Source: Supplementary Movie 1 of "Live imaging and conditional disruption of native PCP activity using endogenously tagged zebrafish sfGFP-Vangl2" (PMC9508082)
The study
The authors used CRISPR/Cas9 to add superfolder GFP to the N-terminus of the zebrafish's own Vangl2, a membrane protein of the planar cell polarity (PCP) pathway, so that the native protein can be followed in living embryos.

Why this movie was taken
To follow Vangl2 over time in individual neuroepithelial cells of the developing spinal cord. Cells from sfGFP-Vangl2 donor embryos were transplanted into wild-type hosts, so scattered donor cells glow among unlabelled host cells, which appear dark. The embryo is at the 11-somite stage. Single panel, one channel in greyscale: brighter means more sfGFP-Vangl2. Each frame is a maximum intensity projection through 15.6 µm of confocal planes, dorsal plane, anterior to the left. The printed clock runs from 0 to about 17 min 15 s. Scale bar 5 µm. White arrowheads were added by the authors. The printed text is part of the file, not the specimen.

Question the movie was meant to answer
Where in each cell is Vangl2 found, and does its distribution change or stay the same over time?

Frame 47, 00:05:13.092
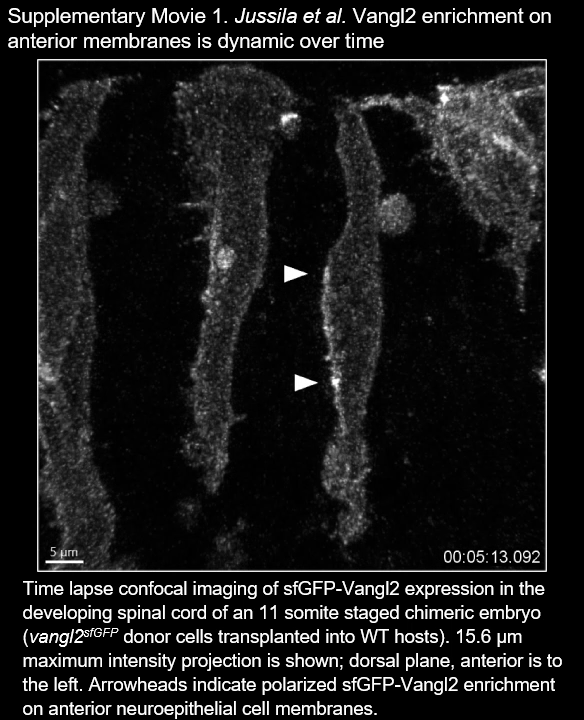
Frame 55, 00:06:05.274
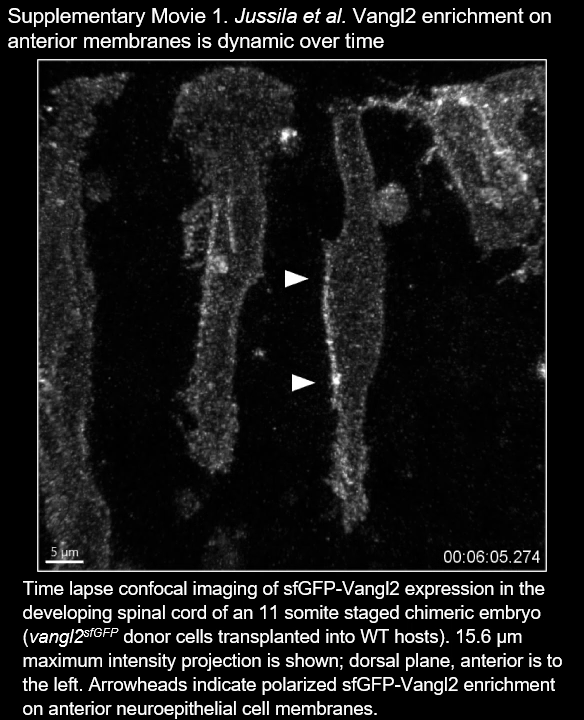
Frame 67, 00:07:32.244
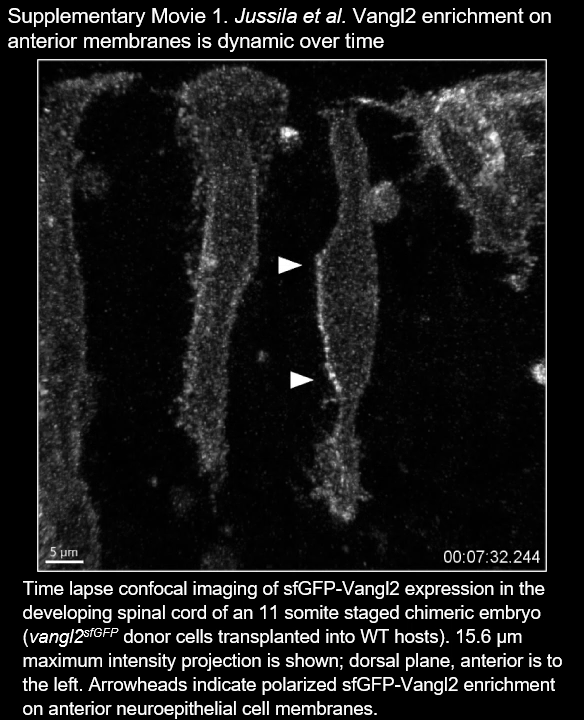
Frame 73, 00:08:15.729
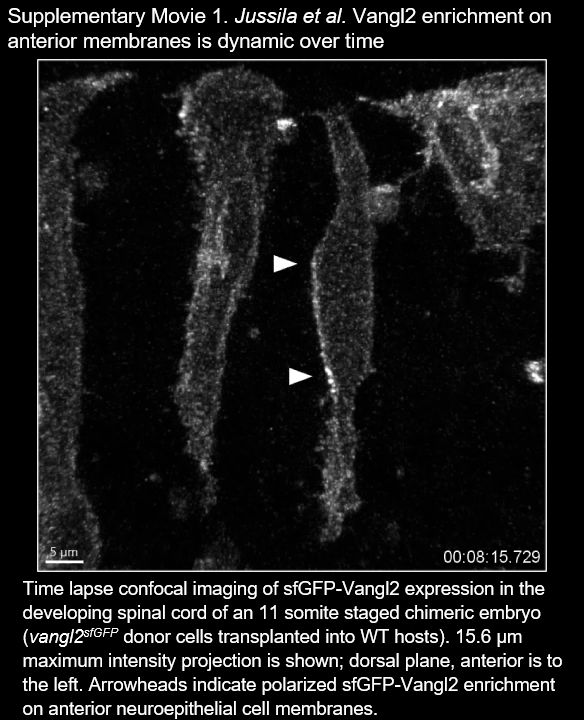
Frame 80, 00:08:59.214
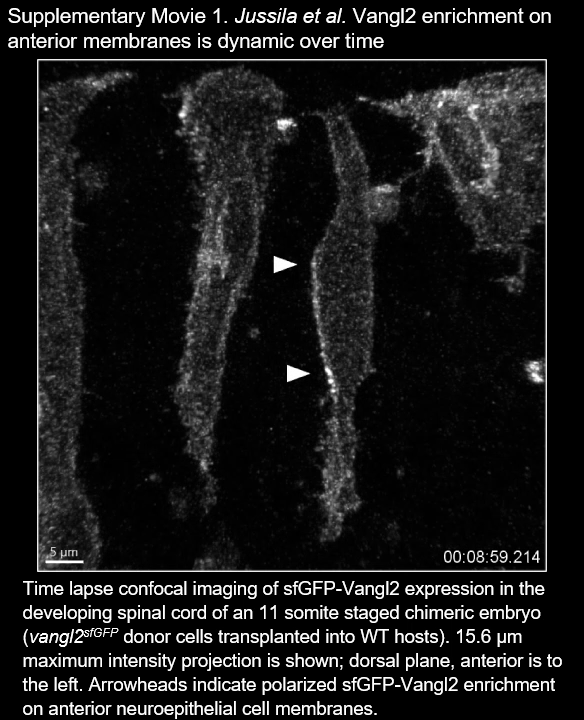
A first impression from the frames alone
The tip-side end of the Vangl2 domain creeps slowly toward the basal end. The bright end first shifts tipward by several µm, up to about 4:38. From then on, in successive stacks, it lies progressively closer to the basal end, by roughly 5 µm in total. The shoulder at the other end of the line stays in nearly the same place late on, so the main stretch shortens from about 16 µm (13:28) to about 12 µm (17:14). The cell's basal end and average tip position do not shift in the same steady way, although the field jitters by 1-3 µm. The notes treated each change as random regrouping, but a net direction would suggest cortical flow, shortening of the anterior contact, or directed transport. Identity of the spot between stacks is not proven.

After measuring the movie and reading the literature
Bright Vangl2 spot slides along cell, both ways
In two of the four cells we could examine, a bright cluster of the polarity protein Vangl2 shifts about 5 to 7 µm along the cell's front edge, first one way and then back, so there is no steady creep towards the cell's base, and the cause is not known.

Vangl2 marks the front side of neuroepithelial cells, and here its brightest cluster lies at the tip-side end of the front-edge line. The first reader saw this end creep towards the base and suggested flow, contact shortening or transport.

What fails comes first. A fixed direction does not hold: in 2 of 2 trackable cells the cluster reverses. In Movie 1 it travels 5.4 µm tipward before going 6.7 µm basally, netting 1.3 µm. In Movie 2, one cell's cluster, measured from its own foot, goes 6.1 µm basally and then 5.7 µm tipward. Walks with random signs produce runs as long in 21% and 35% of trials. The claimed shortening also fails: late on there are two spots, the lower stays in place, and the membrane beyond brightens, so the line shortens to 12 µm only if the upper spot is called the end.

What stands is that the movement itself is not noise or arrowheads. The file has 24 real stacks. With arrowheads masked, the brightest point on the traced edge follows a path far smoother than shuffled stacks or a tracker on the rear edge. In-plane drift is too small to explain it, although against the bleb the last minutes are weak.

I then tested a simple cause, that the cluster rides on the narrowing where the body meets the ruffling tip. A ledge on the opposite edge first looked convincing, r = 0.75 in 15 sharp stacks. Using all 24 stacks r falls to 0.16, and removing trends turns it to -0.4. I therefore withdraw that as an explanation and leave it as a possibility. A spike and dark gap beside the cluster mid-movie are seen, but whether they push or hold it is untested.

So the reading I keep is narrow: 2 of 4 cells tried show a cluster shifting micrometres both ways along the front edge, cause unknown. Serial appearance of unrelated clusters remains a serious rival at 30%, since identity cannot be followed across 44 s gaps, and rolling in depth cannot be excluded in a projection.

The authors already call the enrichment persistent and dynamic, show Vangl2 in protrusions, and state that it does not predict membrane behaviour; Fig. 2 and Supplementary Fig. 3 give single time points only, and reviewers were told the movies are descriptive. Frog, neuron and fly papers cover contractile junctions, filopodia and long-lived puncta. Only the measured path, its reversal and the splitting are added here.

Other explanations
1. Unrelated clusters brightening and fading in turn (about 30%). For: jump 362 to 382 px between stacks 5 and 6, several peaks in stacks 7-11, late two spots. Against: smooth small steps elsewhere, shuffle test.
2. Directed transport or cortical flow to the base (about 10%). For: -0.49 µm/min after stack 7. Against: reversal in 2 of 2 trackable cells. Window correlations above and below the cluster were unstable (-14 to +14 px), so flow is untested rather than excluded.
3. Drift, tilt or rolling in the 15.6 µm projection (about 8%). In-plane drift is too small; out-of-plane rolling cannot be checked in a projection, and the bleb's 20 px excursion shows local movement.
4. Arrowheads guiding the eye (about 2%). The masked profile gives the same track.

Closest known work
Nearest: PMC9508082 (source, opened in passages): same cell, 'dynamic' and 'persistent' already stated. Left as new: only the measured path, reversal and late splitting.
PMC6115189 (opened, passages): Xenopus neural plate, Vangl2 and Prickle2 enriched at shrinking junctions with polarised turnover; junction intensity, not a cluster moving along an edge.
PMC4798406 (opened, passages): zebrafish branchiomotor neurons, GFP-Vangl2 at filopodial tips before retraction (11 of 84 filopodia); different cell type, single-time-point events.
PMC3094756 (opened, passages): fly wing, polarity puncta persist for hours; different tissue, no sliding described in the passages read.
PMC12509490 (abstract only): contractions, punctate Cdh2 and protrusions at the zebrafish neural plate surface; no Vangl2 in the abstract.
Other searches gave no title or abstract describing a sliding Vangl2 cluster; this is an open-access abstract search, not proof of absence.

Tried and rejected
Measurements against my readings: tip, shoulder and body centroid correlate 0.49, 0.49 and -0.48 with the peak in stacks 6-23; the width-based neck gives -0.25 and jumps to 440 px. The posterior ledge fails when all stacks are used (r = 0.16) or trends removed (r = -0.4, sharp stacks), its step correlation is -0.12, cluster and ledge differ by up to 17 px, and over stacks 7-18 their slopes differ (-0.53 against -0.30 µm/min). Flow by window correlation unstable. Debris landmark lost lock twice (scores 0.22, 0.42). Threshold domain end jumped 370-480 px late. Random-sign walks give as long a run in 21% (Movie 1) and 35% (Movie 2 cell), so even the long runs are not shown to be directed. In Movie 2, left neighbours drift up to 11 px and the foot 17 px, so values were taken from the foot. First loading attempt failed.

